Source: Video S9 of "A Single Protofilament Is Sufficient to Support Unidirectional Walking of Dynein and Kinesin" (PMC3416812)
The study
The authors use purified proteins, with no cells, to ask how many protofilaments (the lengthwise rows of tubulin in a microtubule) a motor protein needs as a track. They compare ordinary microtubules with zinc-induced tubulin sheets, in which neighbouring protofilaments run antiparallel and face opposite sides, a design meant to leave motor binding sites exposed on only one protofilament at one edge.

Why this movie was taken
It is the single-molecule test for dynein. A truncated yeast dynein dimerised through GST and tagged with GFP (green) is imaged by TIRF microscopy with 1 mM ATP at 23-25°C. Tubulin polymers carry Cy5 (red). Green frames from a continuous recording are overlaid on the Cy5 image, so red is apparently a still. Left: microtubules (MT). Middle: microtubules fixed with glutaraldehyde, MT(GA). Right: zinc-sheets, labelled Zn-sheet, also glutaraldehyde-fixed according to the caption. Scale bar 2 µm. Playback is 60 times real speed; no clock is printed.

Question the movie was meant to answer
How do single dynein molecules behave on each of the three kinds of polymer, and does their behaviour differ between them?

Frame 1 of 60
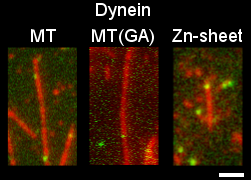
Dynein is a minus-end-directed motor, and here two truncated yeast heavy chains are joined by GST so that two motor domains can work as a pair. In each, an ATP-hydrolysing AAA+ ring swings a linker to produce force and signals through a coiled-coil stalk to a small tubulin-binding domain, switching its grip between tight and weak. In other work, such dimers take many steps before detaching, at roughly 100 nm/s, and their steps vary in length and often go sideways to neighbouring protofilaments. The zinc-sheet should remove that sideways choice, testing whether both heads can share one protofilament. The glutaraldehyde-fixed microtubule controls for damage to binding sites by crosslinking.

Dynein is already bound sparsely to all three polymers. GFP spots sit near both ends of the long microtubule, one fainter spot lies low on the fixed microtubule, and a bright one occupies one end of the roughly 4 µm zinc-sheet. Other spots lie off the sheet, probably dynein stuck to glass or to tubulin fragments, so a spot alone does not prove productive binding. Polymer polarity is unmarked, and one frame cannot separate walking from static attachment; sustained displacement along the polymer is the evidence to look for.

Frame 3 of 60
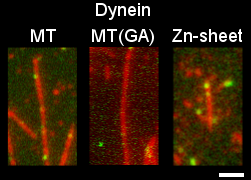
Dynein is exchanging with the polymers, with new motors binding from solution while others stay attached, but no molecule has yet made a clear run. On the zinc-sheet, a second GFP spot emerges about 0.6 µm inward from the end that was already occupied. It is faint at first and then distinct, while the end spot remains. It probably marks a new dynein landing on the exposed protofilament, although a motor leaving an unresolved cluster at the end could look the same. Either way, dynein can bind along the sheet as well as at its tip.

On the plain microtubule, the spots near both ends hold their places while faint signals appear between them, close to the noise. On the fixed microtubule, a spot appears at the upper edge of the view and the lower one fades with only a slight upward shift. Beside the sheet, two spots on a short tubulin fragment draw together, possibly by one motor moving. An off-sheet spot dims, through partial bleaching or unbinding.

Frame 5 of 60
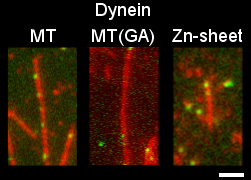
On the plain microtubule, dynein keeps loading while bound motors barely advance. A new GFP spot appears about a third of the way down the filament, probably a motor landing from solution, while the upper spot holds its place. The previously faint signal in the lower half becomes distinct and shifts up by roughly 0.2 µm; the spot near the lower end creeps the same way by about 0.1 µm. A shared direction would fit minus-end-directed walking, but these shifts are still too small to call runs.

On the fixed microtubule, a spot low on the filament brightens, then weakens without net travel, so crosslinked tubulin still shows at least brief binding.

On the zinc-sheet, the end motor persists and the inner spot dims nearly in place, so there is attachment but no clear movement. A signal beside the far end fades, through unbinding or bleaching, and another dynein appears on a nearby tubulin fragment, showing that motors are still arriving.

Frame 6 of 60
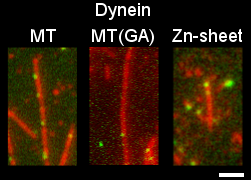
On the plain microtubule, one dynein now looks like a slow walker. The motor in the lower half advances roughly another 0.1 µm in the same direction as before, while the two motors above it and the one near the lower end hold their places. The lack of movement in its neighbours argues against stage drift, so this is probably ATP-driven stepping. Why the others stay put is unclear; they may be paused or inactive.

On the fixed microtubule, the low-lying dynein is still present and distinct at nearly the same site, so its earlier weakening was probably signal fluctuation rather than release. The motor at the upper edge disappears, through detachment, bleaching or movement out of view.

On the zinc-sheet, both the end motor and the dimmer inner motor stay bound without measurable travel. Beside it, the two signals on the short fragment are now hard to separate, and a nearby off-sheet dynein dims in place, through partial bleaching or the loss of one of several motors.

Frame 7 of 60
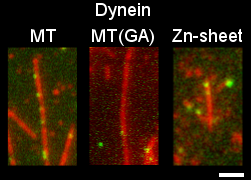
Dynein in the lower half of the plain microtubule keeps walking, gaining roughly another 0.1 µm in the same direction while dimming. At the lower end, the parked motor's signal stays in place, but light spreads ahead of it by about 0.4 µm. A second dynein is probably leaving a cluster there or landing just beside it, so this is not yet a step by the parked motor. The upper two motors still hold their places, so drift of the whole filament is unlikely. A faint signal between the two groups may be a new landing, but it is close to noise.

On the fixed microtubule, the low-lying dynein shifts upward by about 0.15 µm without leaving the filament. This is the first hint that crosslinked tubulin still supports stepping, though one small shift is not yet a run.

On the zinc-sheet, both motors remain attached without measurable travel. The spots at the lower and left margins of the view disappear and one on a nearby fragment dims, probably by unbinding or bleaching. Dynein's persistence on the sheet shows stable attachment, but does not yet show whether it can step there.

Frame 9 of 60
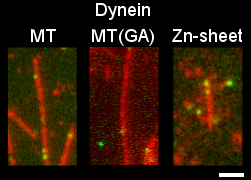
Dynein keeps a slow, steady walk on the plain microtubule and may also be creeping along the zinc-sheet. On the plain microtubule the lower-half motor gains about 0.15 µm while dimming. The lower-end signal has resolved into a parked motor and a second one roughly 0.5 µm ahead, which begins to advance. The second motor from the top vanishes from its site; for one frame a spot lies about 0.7 µm farther up, then it is gone. That would be a jump several times longer than any walker here makes in a frame, so a detachment plus an unrelated brief landing is at least as likely as a fast run.

On the fixed microtubule, the low-lying motor advances by about 0.1 µm, its second gain in a row, and dynein reappears at the upper edge.

On the zinc-sheet, the inner motor stays bound and looks more distinct. Each sheet motor moves only about 0.1 µm here, near the localisation error, but both have shifted the same way since frame 3, by about 0.15–0.2 µm, while an off-sheet dynein kept its place. Slow stepping toward the occupied end is therefore possible. An off-sheet dynein near the lower corner disappears.

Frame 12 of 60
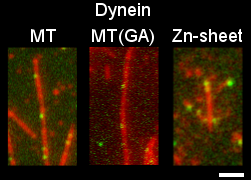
Dynein is now stepping directionally on the crosslinked microtubule, and probably on the zinc-sheet. The low-lying motor on the fixed microtubule advances steadily in one direction, about 0.4 µm in all, extending its earlier creep into a slow run. Glutaraldehyde therefore leaves the track usable, so fixation alone could not explain a failure to walk on the sheet. Another dynein lands higher on this filament, while the upper-edge motor disappears.

On the zinc-sheet, the inner motor moves progressively toward the end motor, by roughly 0.2 µm, until the two nearly merge. This brings its approach to about 0.4 µm, made in small shifts the same way since frame 3. The end motor, which crept about 0.25 µm toward the tip earlier in the recording, now holds still, as does an off-sheet dynein, arguing against drift. Changing brightness between two poorly resolved motors could still contribute.

On the plain microtubule, the mid-filament motor, which is the lower-half walker, brightens, perhaps because another dynein joined it, and advances about 0.3 µm. The motor that separated from the lower-end pair gains about 0.2 µm the same way; its partner and the top motor stay parked.

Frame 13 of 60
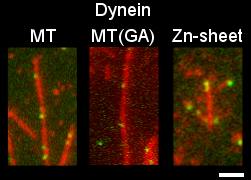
Dynein stays attached to all three polymers over this single step and hardly travels, so the system is mainly showing its slow, paused side. On the zinc-sheet, the inner motor keeps the position it reached beside the end motor, and the end signal brightens slightly. Neither motor detaches, but the inner one gains no measurable distance, so its earlier approach is neither extended nor reversed. It may be pausing or blocked by the end motor; their overlapping signals cannot distinguish these. Beside the far end, one faint flanking signal fades, and the dynein at the left margin vanishes, through unbinding or bleaching.

On the plain microtubule, the mid-filament motor and the lowest motor hold still, while the upper member of the lower pair becomes clearer and creeps up by perhaps 0.1 µm. The top motor dims in place.

On the fixed microtubule, the slow walker barely advances and the higher motor stays put. A signal reappears at the upper edge, probably another landing or a motor entering view.

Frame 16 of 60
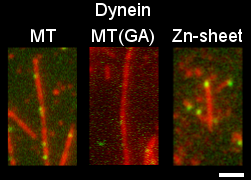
Dynein walks on both kinds of microtubule. On the plain one, the mid-filament motor advances in every frame, by about 0.3 µm in all, and the upper member of the lower pair covers a similar distance. By the end a second signal is distinct about 0.25 µm ahead of the mid-filament motor, near a site where a faint dynein was seen before, so the two now overlap. The lowest and top motors stay parked, so the track is not drifting.

On the fixed microtubule, the slow walker dims but gains another 0.25 µm or so, while the higher motor falls to near noise, by unbinding or bleaching.

On the zinc-sheet, the inner motor's signal abruptly doubles about 0.4–0.45 µm from the end motor, probably because another dynein joined it there. Then only the end signal remains, weighted slightly inward. The total light falls by about as much as it had risen, so the added dynein was probably lost while the original closed the last stretch and merged. Loss of the inner motor alone cannot be excluded. Its earlier approach already suggests stepping on the sheet, but this ending does not settle it. Beside it, a faint signal on tubulin debris brightens abruptly, probably another dynein landing.

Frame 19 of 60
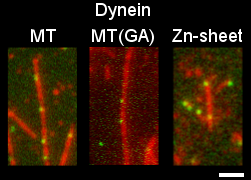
Dynein is now being recruited to a new site on the zinc-sheet, but it does not walk there. A motor appears about 1 µm inward from the previously vacant end, faint and then distinct, so binding extends well along the sheet. A weak signal beside the sheet is lost shortly before, so the motor may have transferred from there rather than landed from solution. The motor at the opposite end dims in place, probably by partial bleaching or loss of one of several molecules. A second dynein also loads onto the other end of a nearby fragment.

On the plain microtubule, the upper member of the lower pair keeps walking, gaining about 0.2 µm, while the mid-filament motor slows almost to a halt after its run, as expected if bouts alternate with pauses. The top signal shifts back by about 0.15 µm, perhaps through a backward step or an unresolved new arrival.

On the fixed microtubule, the slow walker brightens but pauses, and another dynein lands about 1.5 µm ahead of it.

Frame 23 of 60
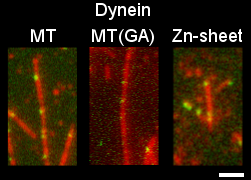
Dynein on the plain microtubule is again stepping in one direction. The upper member of the lower pair walks about another 0.4 µm, dimming as it goes, and the lowest motor creeps about 0.1 µm the same way. The mid-filament signal makes no net advance: it jumps back by about 0.3 µm, then settles near where its walker stopped. Two unresolved dyneins changing brightness would explain this, although single dyneins are also known to step backward (PMC6783262). The top motor brightens in place, and another dynein loads onto a neighbouring microtubule.

On the zinc-sheet, the motor near the far end stays bound, but its signal stretches along the sheet and partly resolves into two about 0.4 µm apart. A second dynein may have landed, or one of two may be stepping inward; no run is established. The motor at the opposite end flickers in place.

On the fixed microtubule, the slow walker advances about another 0.25 µm and then drops to noise, by release or bleaching, ending a run of about 1.4 µm. The motor ahead of it stays put while another lands about 1.5 µm farther on, so crosslinked tubulin continues to recruit dynein.

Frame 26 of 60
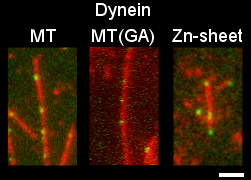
Dynein keeps loading onto the zinc-sheet, but this interval adds no clear run there. A motor appears in a single step at the sheet's previously vacant tip, so it probably landed there from solution. The paired signal just inward of that tip stays bound, its weight shifting inward by no more than 0.2 µm, which a brightness change between two unresolved motors could mimic. The motor at the opposite end only flickers. On a fragment beside the sheet, two bound dyneins vanish, by unbinding or bleaching.

On the plain microtubule, the upper member of the lower pair walks on without a rest, gaining about 0.3 µm in its usual direction. The mid-filament motor moves by about 0.1 µm at most and is effectively paused, while the top motor stays parked and the lowest dims.

On the fixed microtubule, a distinct dynein appears about 0.35 µm behind the place where the slow walker was lost. That is opposite to the walking direction, so it is more likely a new landing than the same motor brightening again. The two motors ahead of it stay put, the farther one fading.

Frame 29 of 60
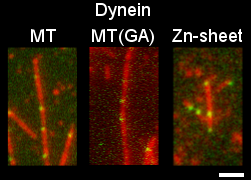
Dynein at the zinc-sheet's tip may be starting to step inward, so stepping on the sheet looks more plausible, though still short of a run. The recently landed tip motor dims and then shifts progressively inward by about 0.2 µm, while the opposite-end motor and a bright off-sheet dynein stay put, arguing against drift. The paired signal ahead of it condenses into one compact spot, weighted up to 0.15 µm farther the same way. The rear motor may have caught up, or one may have been lost. This is also the direction the earlier inner motor took, as expected if the exposed protofilament has one polarity. Another dynein lands on debris beside the sheet.

On the fixed microtubule, the motor low on the filament advances about 0.2 µm in the usual direction; the one ahead flickers in place.

On the plain microtubule, the upper member of the lower pair gains about 0.25 µm and the mid-filament motor about 0.15 µm. The top motor fades to near noise, by release or bleaching.

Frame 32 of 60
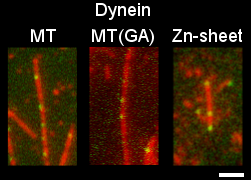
Dynein at the zinc-sheet's tip keeps moving inward, strengthening the case that it can step along the sheet. It pauses, then gains about 0.15–0.2 µm, bringing its progress over the last two intervals to roughly 0.35–0.4 µm. The motor ahead dims but stays in place, as do the opposite-end motor and the one on a nearby fragment, which argues against drift. The tip signal brightens at the end, so a second motor landing slightly inward could account for part of the shift. Beside the sheet, one off-sheet dynein disappears and its neighbour dims in place, by unbinding or bleaching.

On the plain microtubule, the upper member of the lower pair walks steadily for another 0.3 µm, while the mid-filament and lowest motors gain about 0.1 µm each. A distinct signal returns at the top motor's site, so its fading may have been fluctuation rather than loss, unless a new dynein landed there.

On the fixed microtubule, the lower motor advances about 0.2 µm while the one ahead stays put.

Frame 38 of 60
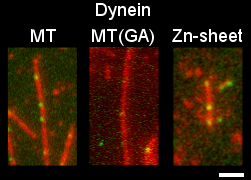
Dynein is now walking along the zinc-sheet. The tip motor moves inward by about 0.45 µm over several frames while the opposite-end motor stays put. Because the Cy5 image is a still, sheet sliding would be invisible, but that fixed motor argues against it. The tip motor's progress since it began moving is now about 0.8 µm, so a brightness change between unresolved motors no longer explains it. The signal ahead of it also advances about 0.45 µm, but most of this comes in one frame, as it brightens and a weaker part stays behind for a few frames. A second dynein probably landed about 0.3 µm ahead there and the original was then lost; only the last 0.1 µm or so looks like stepping. The tip motor's direction is that of the earlier inner motor, as expected of one exposed protofilament with one polarity, so sidestepping is probably dispensable, although the movie cannot show which protofilament is used. New dyneins appear on the neighbouring fragment and just beside the sheet, while another off-sheet one vanishes.

On the plain microtubule, the upper member of the lower pair walks a similar 0.5 µm and the mid-filament motor 0.15 µm; the top one stays parked. On the fixed microtubule, the lower motor gains about 0.25 µm, and the one ahead disappears by release or bleaching.

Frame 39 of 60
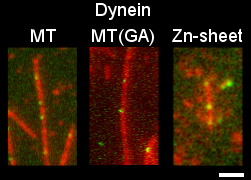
Dynein on the zinc-sheet has dropped back to a near-pause after its run. The inner motor stays bound and moves by no more than about 0.1 µm, within localisation error, while the tip motor dims nearly in place, through partial bleaching, fluctuation or loss of one of several molecules. The earlier run is neither extended nor reversed; GST-dimerised yeast dynein is known to pause often even on an unobstructed microtubule (PMC6783262). The whole zinc-sheet view is brighter in this frame, so the stronger signals on the fragment beside the sheet cannot be read as another dynein joining. An off-sheet motor nevertheless fades, by unbinding or bleaching.

On the plain microtubule, the mid-filament motor and the upper member of the lower pair each step about 0.15 µm in their usual direction, while the top and lowest motors stay parked. On the fixed microtubule, the lower motor brightens and advances about 0.2 µm. A distinct signal returns well ahead of it, at the site of the farther parked motor, which probably only dimmed unless another landed there. The nearer parked motor, whose loss I reported, does not return.

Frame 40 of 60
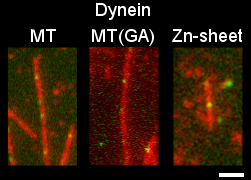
Dynein on the zinc-sheet resumes stepping after its near-pause, while the motor behind it is lost. The inner motor advances another 0.15 µm or so in the same inward direction, staying compact and bright, so the sheet supports the same alternation of pauses and short advances seen on the plain microtubule. The trailing tip motor, already dimming, drops to background, by release or bleaching. No matching brightening appears ahead of it, so it did not catch up with the inner motor. The opposite-end motor dims in place. On the neighbouring fragment the inner signal fades while the outer dynein stays bound, and an off-sheet motor becomes clearer.

On the plain microtubule, the upper member of the lower pair gains just over 0.1 µm, the mid-filament motor fades to near noise, and the top and lowest motors stay parked. On the fixed microtubule, the lower motor dims almost in place and the one ahead holds still; faint signals at the upper edge and lower down may be new landings.

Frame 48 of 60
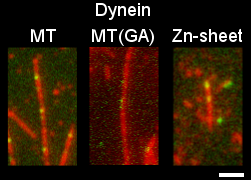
Dynein walks along the zinc-sheet for another 0.5 µm or so. The bright inner motor has now covered about 0.8 µm in a single direction since it brightened ahead of the tip walker, well beyond localisation error. It first barely moves, then dims and advances in two bouts, the later one larger. At the opposite end the signal brightens, weighted slightly inward, probably because another dynein joined. The two signals remain about 1.1 µm apart, so they have not merged. Two dyneins also touch the sheet near the starting tip for a single frame and are gone, so many encounters do not become runs. Beside the sheet, one off-sheet motor is lost and a brighter one lands at almost the same spot, and another loads onto the neighbouring fragment.

On the fixed microtubule, the lower motor advances about 0.3 µm and then pauses, fading. From about frame 43 another signal grows roughly 0.4 µm ahead of it, at the site where a motor had parked before, probably a new landing. The farthest motor fades towards noise.

On the plain microtubule, the upper member of the lower pair gains 0.4 µm and the lowest motor 0.25 µm, and the parked top motor brightens. The mid-filament motor, which I had as fading, walks on while dim and flickering, covering nearly 1 µm. All three tracks thus support stepping interrupted by pauses.

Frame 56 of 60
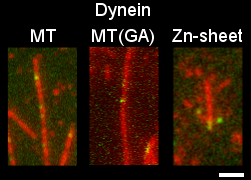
Dynein's run on the zinc-sheet ends as the motors working there are lost and replaced. The inner walker disappears in one step about 1.1 µm short of the end it was approaching. It probably detached or bleached; a rapid final run to the end is possible, but the end signal barely brightens. The end motor then dims in stages to background, as expected for a cluster losing motors or fluorophores. At the opposite tip, where the earlier walkers started, a new dynein binds and brightens, its signal then splitting into two, so the sheet can still recruit motors; no new run is established. The neighbouring fragment loses its dyneins while another binds debris beside the sheet.

On the plain microtubule, the upper member of the lower pair stops for about six frames close to where the mid-filament motor paused earlier, then advances about 0.3 µm while dimming. The mid-filament motor, now faint, creeps on toward the parked top motor. The lowest motor gains about 0.2 µm and fades, the top one only flickers, and a dynein lands on an adjacent microtubule, stays parked, then disappears.

On the fixed microtubule, the walker's faint signal is lost, while the dynein at the parking site ahead of it brightens without travelling.

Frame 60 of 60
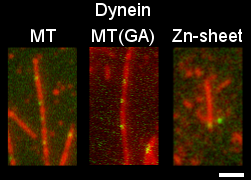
Dynein keeps stepping and loading on the microtubules, while the zinc-sheet gives no second run before the recording ends. On the plain microtubule, the long-running upper member of the original lower pair advances another 0.3 µm or so. Behind it, two faint signals flicker about 0.4 µm apart, near noise, and no walker can be traced between them. The dynein that reappears toward the lower end lies about 0.3 µm beyond where the lowest motor faded and about 1.2 µm from that motor's original site, so it is probably the same slow walker. The parked top motor dims, with the faint mid-filament motor close beside it before it is lost to view.

On the fixed microtubule, dynein lands about 2 µm behind the parked one, as two barely separated spots, and stays with little net travel; the signal ahead becomes distinct again.

On the sheet, dynein remains at the starting tip as its stretched signal becomes more compact, and a motor on debris disappears.

Overall, dynein made directional, pause-interrupted runs on all three polymers. The sheet runs support walking on one protofilament, if the design exposes only one, but these few motors cannot establish equal speed or run length.

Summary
GST-dimerised dynein binds tubulin from solution and uses ATP hydrolysis to step. Motion in this movie was slow and one-directional on each filament, fairly steady between occasional pauses, ending in detachment or bleaching. No clock is printed, so times are frame numbers.

Dynein was bound sparsely to all three polymers at frame 1. On the plain microtubule, a motor in the lower half was advancing by frame 6 and can be followed, with a pause at frames 18–27, for about 3.5 µm. A second, resolved at frame 9, walked about 3.8 µm by frame 60. The lowest motor crept about 1.2 µm, mostly after frame 26, while a site near the top stayed occupied without net travel. On the fixed microtubule, one motor walked about 1.4 µm during frames 6–22, and a later one about 1.3 µm during frames 27–44 before pausing and fading. On the zinc-sheet, the end motor crept about 0.25 µm to the tip by frame 10 and then stopped, and an inner motor followed by about 0.4 µm. Longer walking was convincing by frame 38. The trailing motor was lost at frame 40 and the leading walker at frame 49. Dynein still occupied the starting tip at frame 60.

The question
The movie answers this partly. Single dyneins, or small unresolved groups, bind and move directionally on all three polymers, with pauses. Frames 4–57 and 9–60 show the long runs on the plain microtubule, frames 6–22 and 27–44 those on the fixed one. On the sheet, two motors moved about 0.8 µm each (frames 26–39 and 35–48), both toward the same end, while the motor at that end stayed put. Dynein therefore does not appear to need a normal microtubule lattice, consistent with walking on one protofilament, though that protofilament is inferred from the sheet's design. Per frame, walkers covered about 0.09–0.10 µm on the plain microtubule, 0.07–0.09 on the fixed one and 0.065 on the sheet. If the three views share a frame interval, the sheet may be somewhat slower, but two sheet walkers cannot establish a difference. Run lengths and binding rates cannot be compared.

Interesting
1. Dynein occupies one zinc-sheet end until about frame 56. The first occupant moved to that tip and then held still, and later walkers head the same way. It may be retained at the minus end, or stuck there. In the companion kinesin movie a walker also dwells at its sheet's end, so holding at an end need not be special to dynein. Confidence is low to moderate. Polarity-marked sheets and dwell times at both ends would test this.

2. Pauses recur at the same places. On the plain microtubule, two walkers paused at nearly the same point (frames 18–27 and 47–53). On the fixed one, dynein parked at one site in frames 19–36 and again from about frame 43. Lattice defects or bound obstacles could hold motors, and crosslinks are not required, since the unfixed track does it too. Chance is possible. Confidence is moderate. Pause maps over many motors on the same track would test it.

3. Parked and walking dyneins share the plain microtubule, with one upper site occupied for most of the recording. Some motors may be inactive, or the site may be sticky. Confidence is high for coexistence, low for cause. Photobleaching that site and watching replacements, plus varying ATP, would separate these.

